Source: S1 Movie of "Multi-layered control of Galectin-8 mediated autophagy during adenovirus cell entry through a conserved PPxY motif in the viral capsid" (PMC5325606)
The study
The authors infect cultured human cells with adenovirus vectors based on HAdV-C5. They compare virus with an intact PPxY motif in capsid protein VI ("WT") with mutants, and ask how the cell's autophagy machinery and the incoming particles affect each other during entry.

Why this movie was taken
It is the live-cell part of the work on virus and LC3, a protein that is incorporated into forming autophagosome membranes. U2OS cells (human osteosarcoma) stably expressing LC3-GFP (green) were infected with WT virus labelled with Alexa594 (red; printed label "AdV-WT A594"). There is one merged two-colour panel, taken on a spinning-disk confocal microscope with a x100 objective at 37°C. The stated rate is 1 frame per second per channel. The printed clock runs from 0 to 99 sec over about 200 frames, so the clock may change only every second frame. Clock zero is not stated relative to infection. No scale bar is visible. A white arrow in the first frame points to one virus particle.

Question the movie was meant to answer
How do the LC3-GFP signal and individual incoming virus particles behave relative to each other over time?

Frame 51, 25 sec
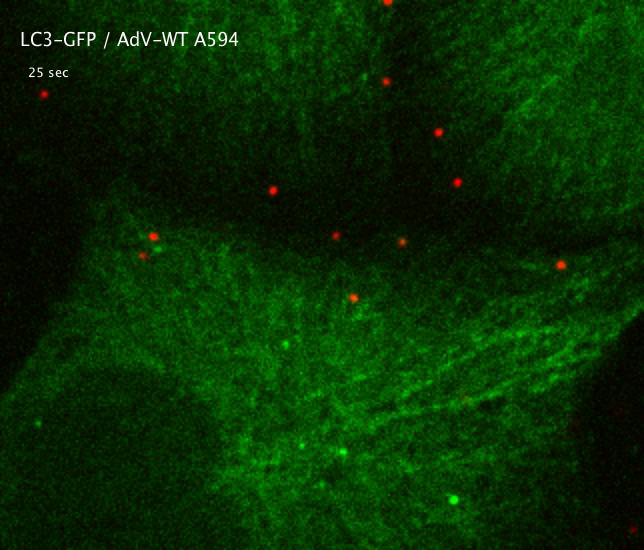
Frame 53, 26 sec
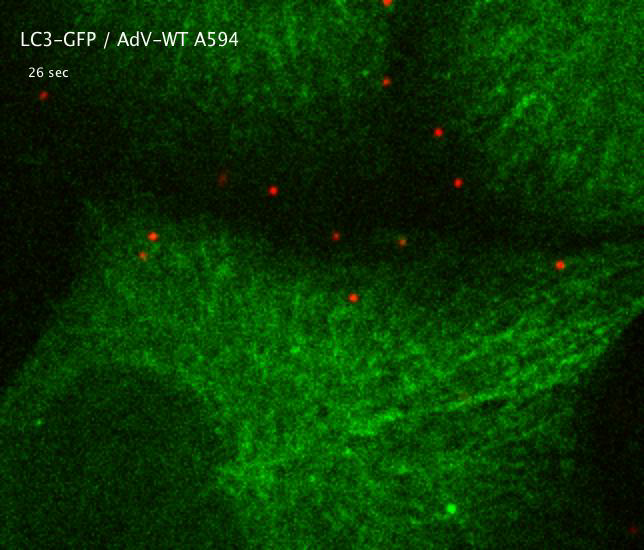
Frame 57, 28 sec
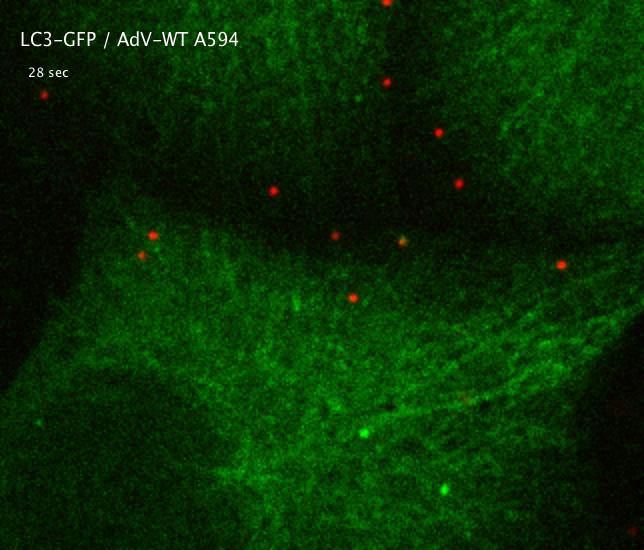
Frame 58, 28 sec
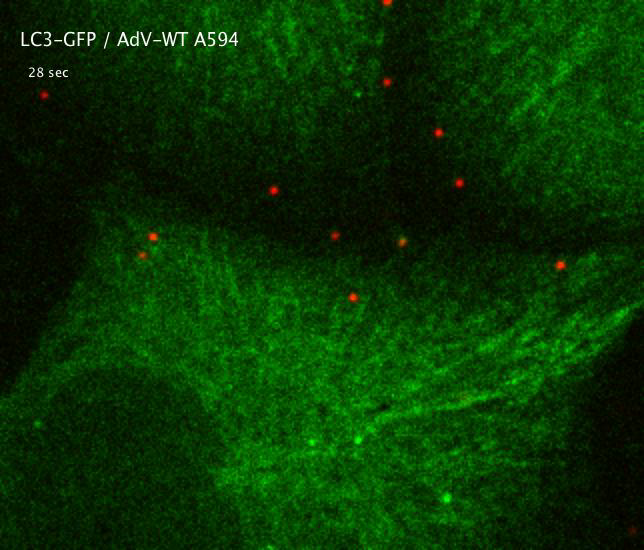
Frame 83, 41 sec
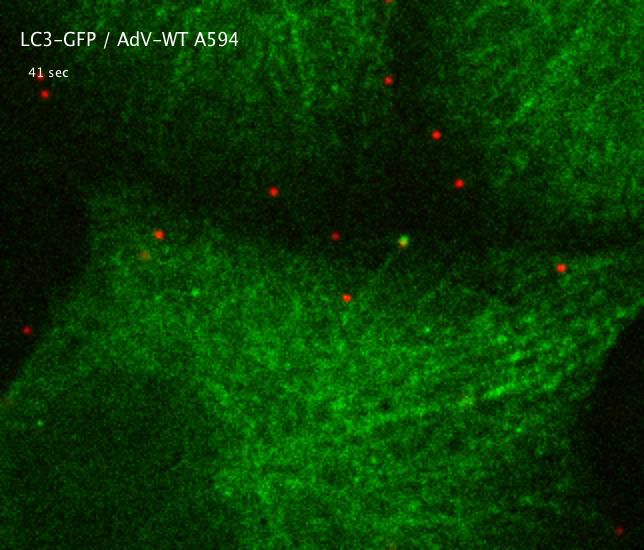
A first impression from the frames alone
LC3 builds up in place on one incoming WT particle within about 30 sec, with no LC3 body seen arriving. Seen: the particle lacks detectable LC3 for about 14 sec. LC3 first rises at about 15 sec, climbs fastest from about 26 to 33 sec and levels off near 45 sec. Virus signal stays about constant, the particle barely moves and tracked neighbours stay negative. Established: adenovirus protein VI ruptures endosomes, and damaged membrane can recruit LC3. Inference: LC3 is added locally, probably to damaged membrane. The rise is fast compared with the minutes usually needed to build an autophagosome, so direct conjugation to the damaged endosome, or to a membrane already at the site, deserves testing. The movie catches the onset as well as the final state.

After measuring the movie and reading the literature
Autophagy marker gathers gradually on one incoming adenovirus
One nearly stationary adenovirus particle (1 of 13 tracked in this movie) starts without the autophagy marker LC3 and gains a bright spot of it over about half a minute on the movie's clock, an event the source paper already shows frame by frame, while virus-free LC3 spots in the same cells can appear at least as fast.

The claim that matters most, how LC3 gets onto the virus, cannot be tested here. There is no z-stack, damage marker, live non-lytic virus or conjugation mutant. What can be tested is whether LC3 builds up in place, and on 1 of 13 tracked particles it does.

The arrowed virus sits at a thin cell edge and hardly moves. For 29 frames it carries almost no LC3 (5.7 units). A faint signal appears near frame 30 and stays at 18-20 until frame 53. It then climbs, passing half maximum near frame 62 and 90% near frame 84, and stays near 100. By the clock these are about 15, 26, 31 and 42 s. The stated frame rate would double the times.

None of the other 12 tracks shows an onset. Red varies by about 20% and field-wide green rises by about 25%, neither enough for an eighteen-fold local rise. Nothing is seen travelling in, and the same search does find moving green dots elsewhere. Local accumulation is the best reading of this event, though a body entering from another plane is not excluded.

The link to membrane damage is inferred from fixed cells, where the non-lytic TS1 virus yields few galectin-8 and LC3 spots. The argument from speed is weak. One virus-free green spot goes from 32 to 153 units in about 20 frames, and 10 of 30 virus-free tracks that start later in the two movies appear nearly in place. They may have come into focus rather than formed, but a rise this fast is not special to virus-bearing membrane. Galectin-8 knockdown left WT association with LC3 unchanged, yet that association starts near 8% and reaches only about 15%, so the null says little.

S2 Movie gives no repeat: its virus is positive from the start, and none of 22 other tracks turns positive.

The source paper already presents the event. Fig 5A shows this virus before and after, with a strip of crops, and the movie legend says it acquires an LC3 coat. Figs 3, 4, 7, 10 and S7 do not show another live onset. I found no rise curve or early shoulder reported. The shoulder is only suggestive: one two-part model fits slightly better than a single rise, another worse. Later work from the group supports a galectin-8 and TBK1 route, while direct LC3 conjugation to damaged membranes is known elsewhere. What remains is a rise time from one particle.

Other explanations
1. A ready-made LC3 body entering from another plane (about 15%). For: single plane; virus-free green spots do appear in both movies, and focus entry cannot be told from formation. Against: graded rise over about 50 frames in register with the virus; the search detects moving green bodies elsewhere but none here.
2. Focus or display change (about 3%). For: red up about 20%, field green up about 25%. Against: local green up about 18-fold; 12 of 12 other tracks show no onset.
3. Bleed-through (<2%). Brighter red neighbours have no comparable green.
4. Canonical phagophore versus direct conjugation to the damaged endosome: not separable here. The speed argument is weak. A virus-free spot at about (130, 234) goes, by the same peak search throughout, from 32 (frames 156-160) to 153 (176-180). More widely, of 30 virus-free green tracks that start after frame 15 (14 in S1, 16 in S2), 10 stay within 4 px over their first ten detections (2 in S1, 8 in S2) (counted from its list). Some reach 90% in about 10-20 frames after detection. These may be formation or focus entry.
5. Galectin-8-independent route: galectin-8 knockdown did not lower WT-LC3 colocalization, but in Fig 7D WT is only about 8-15% and starts near 8% at time zero, so that null result is weak.

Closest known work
Nearest: PMC5325606 (source, opened): same event; what is left is only a measured rise curve from one particle.
PMC9342788 (opened, keyword passages): same group, fixed cells; LC3 puncta at adenovirus penetration sites, reduced in tbk1 knockout; no single-particle onset found in the passages.
PMC11864644 (opened): summary of that galectin-8/TBK1 model.
PMC7156650 (opened, LC3 passages): drug-damaged vesicles in HeLa gained galectin-9 but no LC3B in about 2 min; different trigger and cell.
PMC10476172 (opened, keyword passages): TECPR1 recruits an LC3-conjugating complex to damaged membranes, TECPR1 before galectin-8 on Salmonella; not adenovirus.
PMC9604538 and PMC9082624 (abstracts in search only): V-ATPase-ATG16L1 conjugation of LC3 to endosomes, influenza among triggers; not adenovirus.

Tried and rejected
- Arrival of an LC3 body: none in plane at two thresholds; the search does find moving green dots elsewhere.
- Red-green offset as side attachment: rejected, same offset in S2 Movie.
- A second virus onset: 0 of 12 other S1 tracks and 0 of 22 other S2 tracks.
- Early shoulder as a firm two-step process: one model gains 9 BIC units over the logistic, another loses 13; suggestive only.
- Speed as evidence for a special route: weakened by virus-free spots.
- Galectin-8 knockdown as support for a galectin-8-independent route: too near its time-zero level to carry weight.
- Time base from Fig 5A: its t0 panel does not match the movie's first frame and may precede it; unresolved.
- My first report gave neighbours as 1-15 throughout; those were period means, and smoothed maxima reach 24. It also gave the virus-free rise as 16 to 128, mixing two measures; the single measure is 32 to 153.

